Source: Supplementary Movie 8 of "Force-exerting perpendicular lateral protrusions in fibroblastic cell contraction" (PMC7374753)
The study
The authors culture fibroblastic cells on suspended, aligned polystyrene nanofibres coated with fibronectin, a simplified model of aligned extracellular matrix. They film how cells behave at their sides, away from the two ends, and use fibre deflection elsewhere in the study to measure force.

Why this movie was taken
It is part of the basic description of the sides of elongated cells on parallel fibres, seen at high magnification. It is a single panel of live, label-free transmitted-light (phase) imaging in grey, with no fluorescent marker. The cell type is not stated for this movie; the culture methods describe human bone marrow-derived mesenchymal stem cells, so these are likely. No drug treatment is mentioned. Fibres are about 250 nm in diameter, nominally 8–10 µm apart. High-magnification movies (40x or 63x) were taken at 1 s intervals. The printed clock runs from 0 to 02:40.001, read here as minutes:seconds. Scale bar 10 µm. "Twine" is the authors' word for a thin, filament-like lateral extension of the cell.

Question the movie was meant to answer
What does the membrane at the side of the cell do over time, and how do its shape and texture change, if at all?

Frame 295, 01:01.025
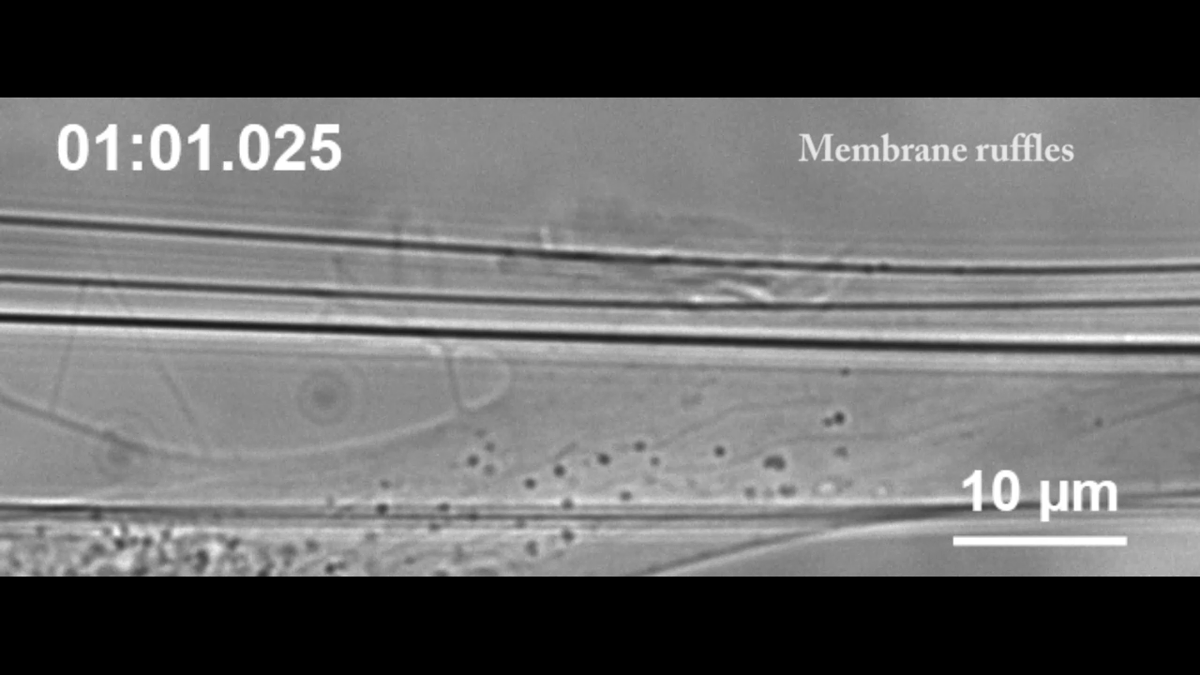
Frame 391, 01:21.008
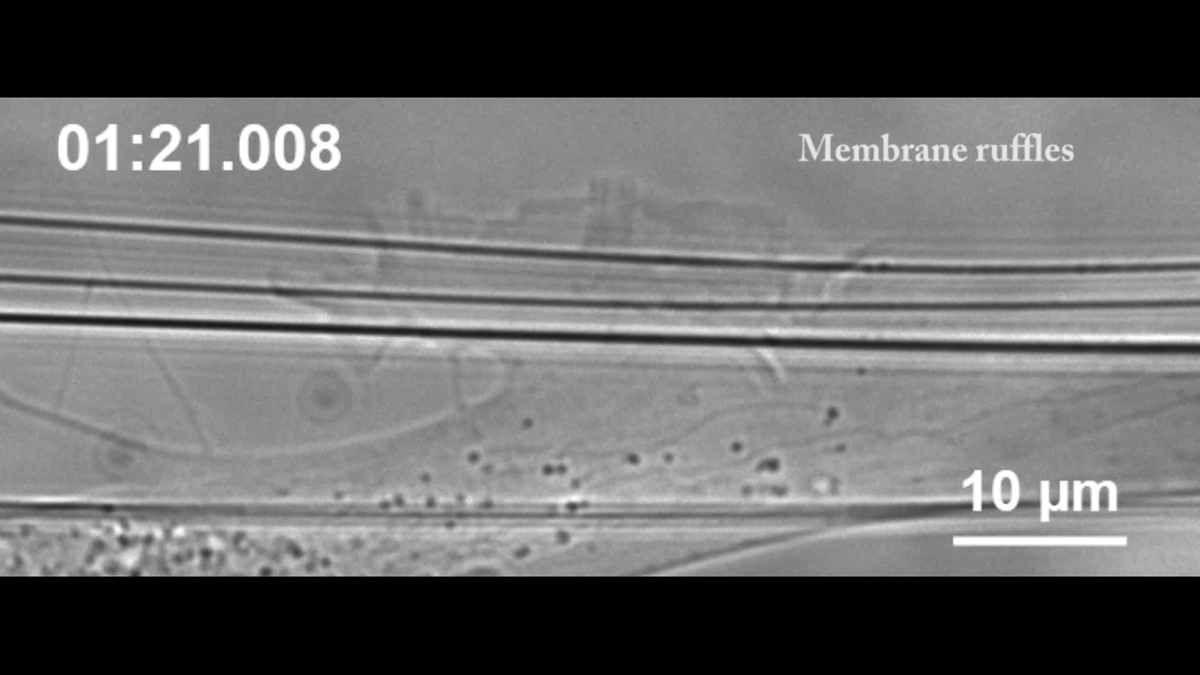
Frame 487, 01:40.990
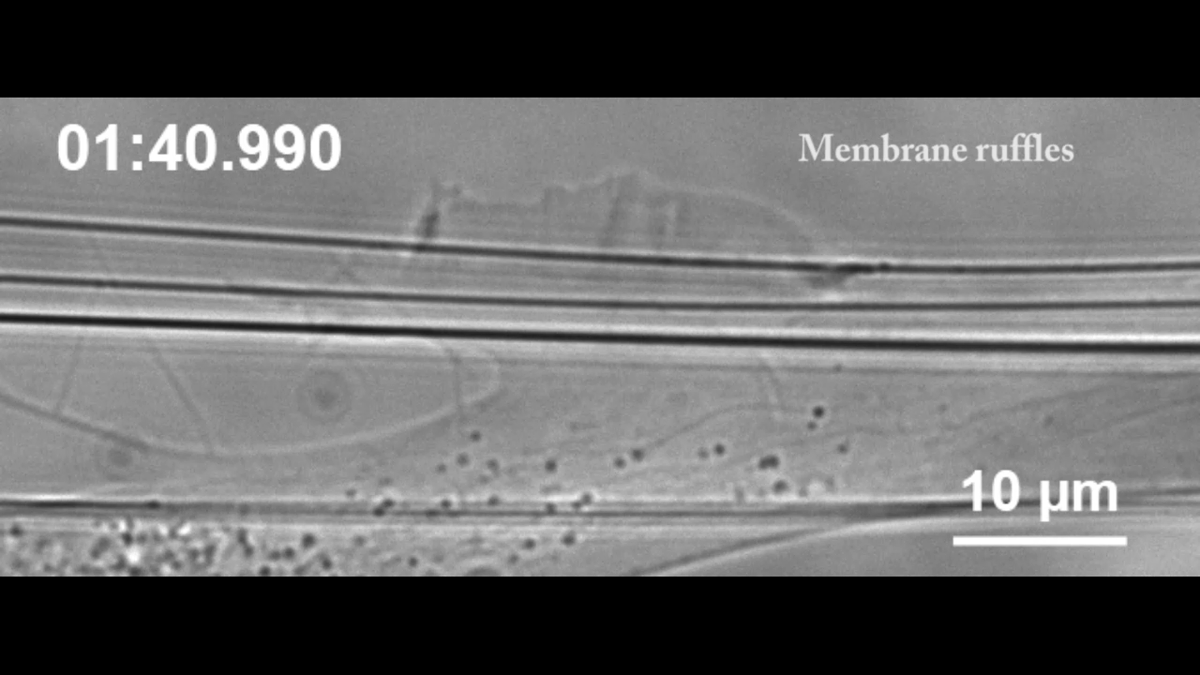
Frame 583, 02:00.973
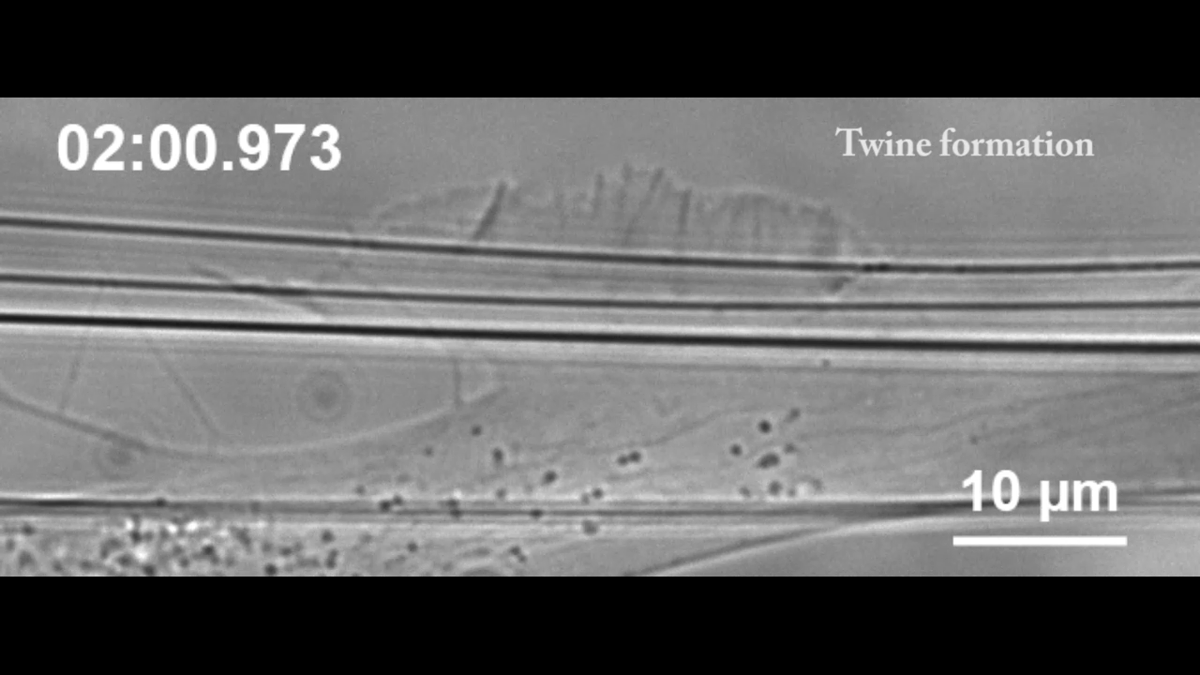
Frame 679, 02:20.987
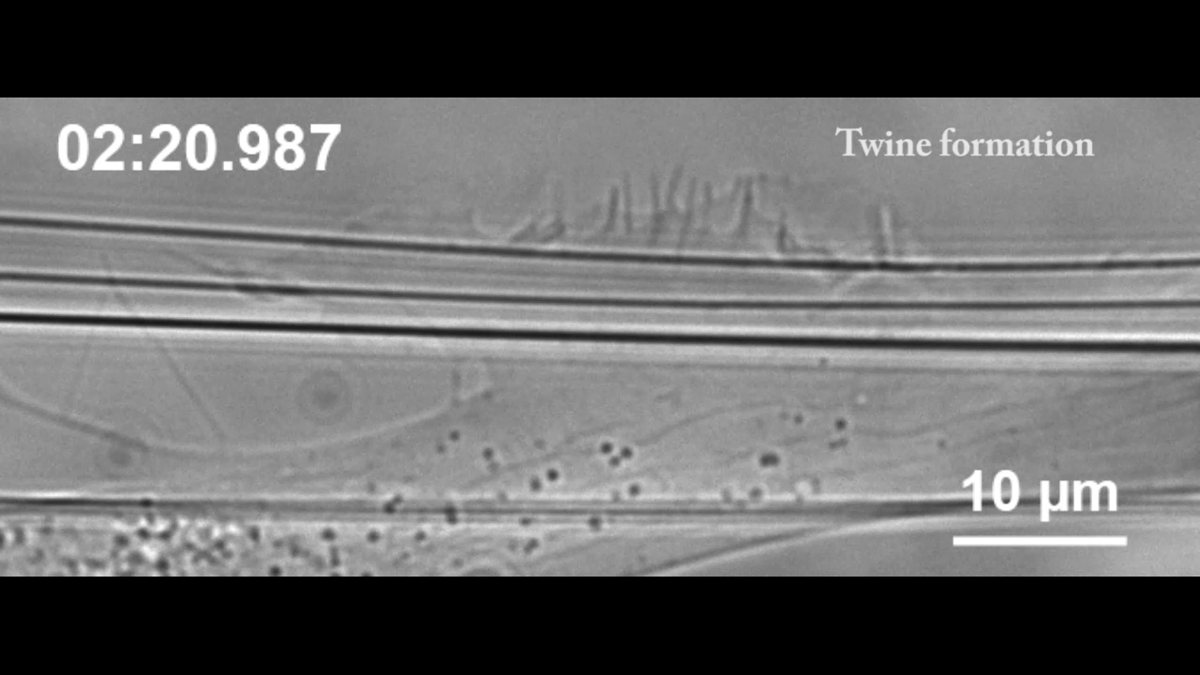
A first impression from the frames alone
The separate folds on the middle fibre may mark one front advancing at nearly constant speed. My notes treated the wedge at 68-91 s, the fold at 105-121 s and the oblique line up to about 137 s as separate transient folds. Lined up in the close-ups, their leading tips fall on nearly one straight track along the middle fibre, away from the lip. The tip covers roughly 7-8 µm in about 70 s, or about 0.1 µm/s. When the fold fades around 95-101 s, a faint mark is still near the expected position, and the next fold darkens there. This suggests a thin sheet edge or filament tip that keeps advancing along the fibre while only its contrast comes and goes. The speed is plausible for actin-driven protrusion. The front is lost by about 153 s. If this holds, fold appearance and disappearance is a poor measure of protrusion here, because thin membrane keeps moving between visible folds. The positions are estimates from contact sheets, and a chance sequence of folds is possible.

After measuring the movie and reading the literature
Fading folds hide an edge that keeps advancing
In one cell filmed once, the thin edge beside a fibre kept advancing for about 14 seconds while its visible fold faded away, but it then stopped on the fibre and only a thread leaning into the open gap went on lengthening, so it was not one steady advance along the fibre.

The question is whether several transient folds on the middle fibre are one thin membrane front creeping along it at steady speed. What follows is one event in one unlabelled cell. Whether the edge is membrane in contact with the fibre, and what lies out of plane, cannot be tested here.

Steady speed along the fibre fails. The edge beside and on the fibre advances at roughly 0.15 µm/s until 102-107 s, then stalls or slips back; a two-phase fit halves the error or better. What continues is an oblique filament growing from the stalled edge off the fibre, from 0.7 µm at 108 s to 5.3 µm at 144 s, while its base retreats; it then shortens. The near-straight track (0.114 µm/s, R² 0.978, 77-137 s) joins these two structures. Nor are the folds one object: dark limbs appear abruptly on the other side of the fibre at about 68 and 109 s, the second 4-6 µm behind the front.

Continuity through the fade holds, in 1 of 1 fade. As the fold loses its darkness, the edge is found at 16 of 16 time points between 91 and 105 s, and 47 of 47 over 77-118 s, against 0 of 35 on bare fibre. Its contrast exceeds shifted and earlier controls beside the fibre and, more weakly, on it; a harsher path test missed it on the fibre. A step of about 0.6 µm at 93 s could be a change from fold to edge. In this event, then, fold visibility was a poor guide to whether the edge was moving, as the reader suggested. The edge even measures faster during the fade in four overlapping bands, but that includes the step and the path tracker does not show it clearly.

The simplest biology, inferred, is a ruffle spreading along and perhaps round the fibre, its rim turning into a twine. The source paper already gives spiralling ruffles at 6.58 µm/min and twines growing at about 0.1 µm/s. Its Fig. 2b uses this movie but marks only the upper lip; Figs 3, 4 and Supplementary Fig. 2 show other cells. PMC10497540 shows ruffles and fibre-bound membrane coiling together round suspended fibres, with the ruffle easier to see. What is left is a single followed edge that outlasts its fold and stalls where a filament starts. None of four other movies opened resolves a comparable edge. A membrane label with depth imaging would decide.

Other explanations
1. One front at constant speed along the fibre (the reader's version). For: composite R² 0.978 to 137 s. Against: the on-fibre edge stops at 102-107 s and the later track is off the fibre. About 5%.
2. Independent folds lined up by chance. For: two abrupt limbs, the second 4-6 µm behind the front, and the step at 93 s. Against: no gap in the outer edge, 47 of 47, with 0 of 35 false detections. True of the limbs; about 10% for the whole sequence.
3. A rigid oblique fold swinging, so that its projected tip moves. For: side crossing, angle 31 -> 22°; the paper says twines swing. Against: projected length grows from 0.7 to 5.3 µm, though tilt out of plane could mimic this and cannot be tested. About 12% as sole cause.
4. Drift, focus or compression artefact. Against: drift corrected; bare stretches give 0 of 35 and 0 of 47. Frames of a 1 s movie are repeated and blended, which limits time precision only. Under 2%.

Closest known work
Nearest: PMC10497540 (passages opened): ruffles at protrusion edges coil round suspended polystyrene fibres, the fibre-bound membrane and ruffle rotate together, and the ruffle is easier to see than the fibre-bound membrane. Same geometry and nearly the same idea; it uses labelled actin, the leading edge of C2C12 cells and angular tracking. PMC7374753 (source, opened): same speeds and ruffle-to-twine sequence; does not track this edge. Left as new: one side edge followed in unlabelled imaging through a fold's fade, then stalling where a filament starts. PMC3914813 (passages opened): model of transient lamellipodia on flat substrates; background. PMC4167701 (opening only): lamellipodium cycles along filopodia. PMC9982589 (opening only): protrusions on single suspended fibres.

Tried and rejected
Fixed-threshold detection on the fibre was unstable. The first leftmost-tip detector locked onto static marks near x 80-110 and was discarded. The -24..-16 px path followed an inner fold and was not used. Whole-region phase correlation was replaced by fibre-profile matching for drift. A possible rhythm of about 40 s in abrupt changes (31, 68, 109 s, weak at 145 s) is too few events to claim. Kymographs of Movies 7 and 9 did not resolve a comparable edge.

